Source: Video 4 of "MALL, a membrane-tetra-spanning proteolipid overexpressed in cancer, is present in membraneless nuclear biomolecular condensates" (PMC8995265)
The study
The authors examine where MALL, a protein with four membrane-spanning segments, is found in cultured human cells, and test what an excess of it does to nuclear proteins and nuclei. The cells here are A431 epidermoid carcinoma cells.

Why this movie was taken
It follows living cells around division. Green is GFP-BAF; BAF is a DNA-binding protein that connects LEM-domain proteins of the inner nuclear membrane to chromatin. Left panel: control. Right panel (+MALL): cell overexpressing untagged MALL from a construct that also makes Cherry, used to identify transfected cells; neither MALL nor Cherry is shown in the movie. Each panel carries its own clock in minutes; the right one runs from -5 to 60 min, and the left one reads 50 min in the last frame. A scale bar is drawn, but its length is not printed (10 µm in the related figure).

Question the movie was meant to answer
Does excess MALL change where GFP-BAF is found as cells divide, and if so, where and when?

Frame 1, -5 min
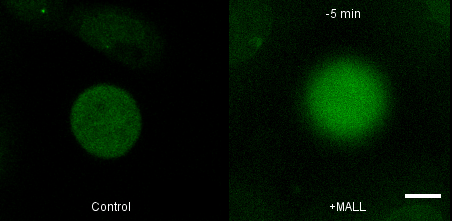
GFP-BAF reports on the link between chromatin and the nuclear envelope. In interphase, BAF dimers bridge DNA and tether it to the LEM-domain proteins of the inner nuclear membrane, such as emerin. Other work shows that VRK kinases phosphorylate BAF at mitotic entry, releasing it from DNA. At mitotic exit, PP2A with LEM4 (ANKLE2) reverses this, and BAF coats the separated chromosomes, binding them into a single mass and recruiting LEM proteins and membrane. The movie asks whether excess MALL, a membrane protein, alters that return or sends BAF elsewhere.

Both central A431 cells appear to be in mitosis, with BAF in its released, soluble state: each is rounded and filled with nearly even GFP-BAF, and neither shows a nuclear rim or a chromatin-bound plate. The control has only faint darker patches, too vague to identify as chromosomes. No extra BAF foci are visible in the MALL cell, but its soft edge suggests it is out of focus, so small ones could be missed. The stronger signal there may reflect expression or imaging settings and need not be a MALL effect. Dimmer, probably interphase neighbours include a few bright spots, even in the control field, so occasional BAF puncta alone would not implicate MALL.

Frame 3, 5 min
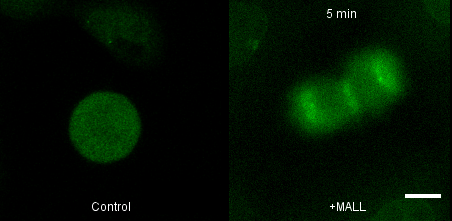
The MALL cell has left mitosis between 0 and 5 min, and BAF is returning to its chromatin. GFP-BAF was still diffuse at 0 min. Now the cell is elongated and pinched at its middle, and BAF is concentrated in a broad plate in each half, where the separated chromosomes should lie. This confirms that the cell was mitotic and shows that excess MALL does not block BAF's return, probably driven by the dephosphorylation described earlier. The brighter point in one plate could be a BAF-rich core region, which forms in normal cells too, or an early focus.

A third, weaker BAF band lies at the division plane. It runs across the division axis, which argues against a chromatin bridge stretched between the daughters. BAF could be gathering at furrow membranes, perhaps through MALL, but overlapping cell edges in this blurred view are another possibility.

The control cell remains round with diffuse BAF, so it offers no stage-matched comparison yet.

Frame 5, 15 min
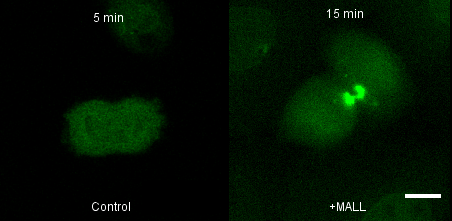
In the MALL cell, BAF abruptly gathers at the division site as the daughters separate. Between 5 and 10 min, two intense BAF bodies form there; by 15 min they have drawn slightly apart, one toward each daughter, with a gap between them. They are too small, and too far from the earlier chromatin plates, to be the daughter nuclei. This makes overlapping edges a weaker explanation for the 5-min band, although the band need not be their precursor. By 15 min a much smaller BAF spot also lies beside the pair, at the edge of one daughter.

BAF may be binding MALL-rich membranes or assemblies flanking the midbody, but neither is labelled. Trapped DNA remains possible because the pair lies along the division axis, and GFP-BAF binds chromatin bridges strongly in another human cell line [PMC13258145]. Meanwhile the plates fall from nearly twice the mid-cell signal at 5 min to barely above it at 15 min, perhaps because the bodies drain BAF from chromatin, though the daughters' blur leaves focus as an alternative.

The control, now at its own 5 min, has elongated and begun furrowing. Faint outlines in each half probably mark chromosomes not yet enriched in BAF, and it has no midzone bodies, but it is at an earlier stage.

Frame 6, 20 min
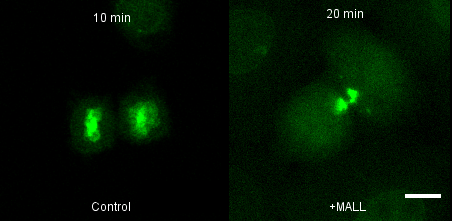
BAF now returns to the control cell's chromatin, giving the first nearly stage-matched comparison. Within one 5-min interval, diffuse GFP-BAF becomes a dense plate in each separated daughter while the surrounding cytoplasm falls to about half and the total stays nearly constant, so the soluble pool is probably being captured by chromatin as BAF is dephosphorylated. Each plate is brightest near its middle, consistent with the core region where BAF and emerin gather in telophase [PMC7289584]. That makes the bright point in the MALL cell's 5-min plate more likely to be normal. The control plates exceed their cytoplasm at least sixfold, whereas the MALL plates reached only about twofold, so BAF's return there was weaker as sampled, though blur and timing contribute. The cleft between the control daughters carries no BAF band or bodies, which strengthens the case that the midzone signal is abnormal, though this is one cell per condition.

In the MALL cell, the paired bodies persist beside the division site, still about 4 µm apart, so BAF is held there rather than passing through. The daughters show only hazy, dimmer BAF and no distinct nuclei. The bodies gain no measurable signal as the haze dims, though their brightest parts are clipped, so continued draining into them is not shown. Neighbours keep their brightness, which makes focus or spreading likelier than bleaching.

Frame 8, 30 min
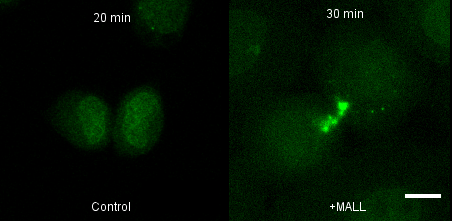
The control daughters rebuild their nuclei quickly. Five minutes after the BAF plates formed, the BAF-rich cores have largely dispersed and BAF outlines each nucleus, a folded, narrow one in one daughter and a rounder one, still with a short bright streak, in the other. By the control's own 20 min both are ovals with BAF inside and a fainter rim; the narrow one has broadened, its section growing from about 65 to 85 µm², while the rounder one has mainly lengthened. BAF has probably joined LEM proteins at a sealing envelope, while nuclear import drives the swelling.

The MALL daughters, about 25 min past their own plate stage, still show no rim or distinct nucleus. BAF stays at the division site: the two bodies move farther apart, and one loosens into clumps that extend toward its compact partner, nearly closing the gap. These irregular shapes suggest material stretched along an intercellular bridge rather than fluid droplets, so trapped DNA remains as plausible as MALL-rich membrane. Two sharp foci lie beside one daughter at 30 min, where a single fainter spot had been visible since 15 min, so small BAF fragments may be multiplying or moving into focus. The haze dims further without a matching gain in the bodies, and blur still prevents concluding that nuclear assembly has failed.

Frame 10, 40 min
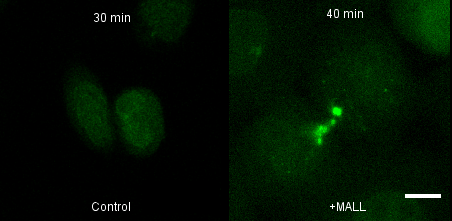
The MALL daughters keep BAF locked at their division site, where the clumped material resolves into a beaded chain about 9.5 µm long. One end rounds into a compact, intense body, a small bead separates beside it, and the other end stays an irregular cluster reaching into its daughter. A faint BAF wisp also continues beyond the compact body toward the second daughter. Rounding weakens my earlier argument against droplets: condensate-like or vesicular material now fits too, although beads along a thin, unresolved DNA thread remain possible. Faint foci are now scattered through both daughters; the pair seen at 30 min is no longer in place, whereas a focus in one daughter stays nearby from 35 to 40 min, so BAF may sit on particles of differing mobility. The daughters' haze dims while interphase neighbours change little, making bleaching a weak explanation. The control cell's signal also falls after division, so dimming need not reflect MALL; spreading and focus could still hide nuclei.

The control daughters keep maturing. At the control's own 25 min a curved BAF-rich line bounds one nucleus on its hollow side, with weaker BAF beyond it, so it is probably the envelope lining a deep indentation. By 30 min that nucleus is a smooth oval with a larger section, probably as the indentation opens and chromatin expands. The other daughter elongates, and no BAF bodies form between them.

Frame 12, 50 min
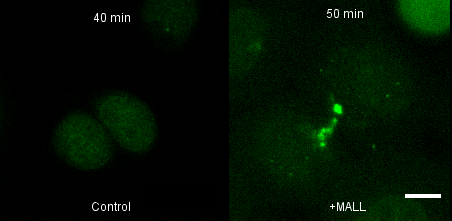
BAF in the MALL cell persists at the division site but is still being rearranged. The beaded chain remains between the daughters about 45 min after the plate stage, with one compact body, a cluster now split more clearly into beads, and the faint wisp beyond the compact body. Since 40 min it has lengthened from about 9.5 to 11 µm and turned roughly 10 degrees, although the daughters' separation and axis hardly change. The chain is therefore being reshaped locally rather than simply drawn out with the cells. The beads do not visibly merge, which weighs against freely fluid droplets; tethered vesicles, a gel-like assembly or beads on unresolved DNA all still fit.

Faint foci remain scattered through both daughters. Several stay near the same place from 40 to 50 min, as if anchored or confined, while a brighter one seen off to one side at 45 min has shifted about 6 µm by 50 min, if it is the same particle. Neither daughter shows a BAF-outlined nucleus, although blur still prevents calling assembly failed.

The control daughters instead hold BAF almost evenly in two smooth nuclei, with no distinct rim. Between 35 and 40 min on their own clock, the nuclei swing into a new arrangement and the elongated one probably rounds up, as would happen if the daughters were respreading. No BAF collects between them.

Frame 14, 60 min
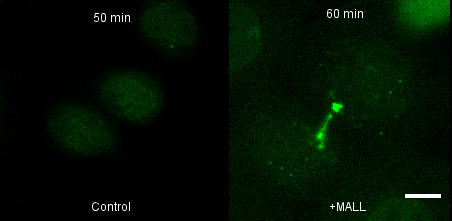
BAF at the MALL cell's division site keeps being remodelled. The loose cluster draws into line over these 10 min, and by 60 min a thin, nearly straight BAF strand runs from close to the compact body to two beads at the other end, while the faint wisp persists beyond the compact body. The strand could be straightening under local tension in an intercellular bridge. The daughters are not clearly pulling it taut, however: their separation rises only from about 27 to 28 µm, the span from about 11 to 11.5 µm, and the strand lies at an angle to the line joining them. Gathering of loose material onto a thread would look similar. The loss of separate clumps weakens my non-merging argument against fluidity, though a strand held straight still suggests tethering: BAF-coated DNA, a membrane tubule or a gel would all fit. The scattered foci persist, and still no BAF-outlined nucleus is discernible.

The control nuclei move apart by 45 min on their own clock, with BAF evenly inside and none between them. In this one pair, then, excess MALL accompanies BAF's initial return to chromatin followed by lasting retention at the division site. Whether MALL binds it there remains untested here.

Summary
BAF links chromatin to LEM-domain proteins of the inner nuclear membrane. In other work, mitotic phosphorylation frees it from DNA, and dephosphorylation at exit lets it coat chromosomes and help rebuild one nucleus per daughter [PMC11103583]. Both cells began rounded, with diffuse GFP-BAF. In the control, furrowing at its own 5 min was followed by BAF plates on chromatin at 10 min, outlined nuclei at 15 min and oval nuclei at 20 min. One nucleus was still indented at 25 min and smooth by 30 min. By 50 min BAF lay evenly inside two separated nuclei, with none between the daughters.

In the MALL cell, BAF also formed two plates at 5 min, plus a weak band across the division plane. Two intense bodies appeared at the division site by 10 min, and the plates faded into haze by 15 min. The bodies became a clumped chain by 30 min, a beaded chain by 40 min and a straight strand by 60 min. A small BAF spot lay beside one daughter from 15 min, foci were scattered through both by 40 min, and no BAF-outlined nucleus was discernible.

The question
Partly. In this pair, excess MALL accompanies a clear change in BAF location after chromosome separation. Before division (-5 min) BAF is diffuse in both cells, and its first return to chromatin (5 min) still occurs, though more weakly than in the control as sampled. The difference is clear from 10 to 60 min, when BAF stays at the division site, joined later by scattered foci; the 15, 30, 40 and 60 min frames show it best. The control puts BAF into nuclei instead (its own 10 to 50 min). One cell per condition, blurred daughters and unlabelled MALL leave cause, direct binding and failed nuclear assembly unresolved. Occasional puncta in control-field neighbours make the division-site signal the stronger evidence.

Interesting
First, BAF's division-site clumps become a straight strand by 60 min. The shape change is clear, but the daughters hardly separate after 30 min, so their pulling apart does not readily explain it; local bridge tension or gathering onto a thread is a guess. BAF could coat trapped DNA, since it binds chromatin bridges in other cells [PMC13258145], a MALL-rich membrane or a gel-like assembly. In a companion movie from the same study, a different GFP marker, probably a nuclear-envelope membrane protein from its pattern, also collects at the division site of a MALL cell but not its control, which favours membrane without excluding DNA. Imaging DNA, MALL, membrane and tubulin together, then cutting the strand by laser, would separate these.

Second, the MALL daughters' BAF plates fade just as the bodies brighten, so BAF may be drained from chromatin, delaying nuclear sealing. The later dimming of the haze does not extend this argument: the bodies gain little or no measurable signal after 10 min, although their brightest parts are clipped, and the control cell dims by about half from its own 10 to 50 min. Steady neighbours argue against bleaching, leaving spreading and focus. Z-stacks with histone, emerin and a nuclear import reporter, plus photoconverted BAF, would test this.

Third, control BAF moves from a bright core to a faint rim and then to an even nuclear signal. Core enrichment is known to be transient in other cells [PMC7289584]. The sequence is fairly clear, though sectioning may hide a rim. BAF may loosen from LEM proteins as nuclei expand, or imported BAF may mask the rim. FRAP at each stage with labelled emerin would distinguish them.

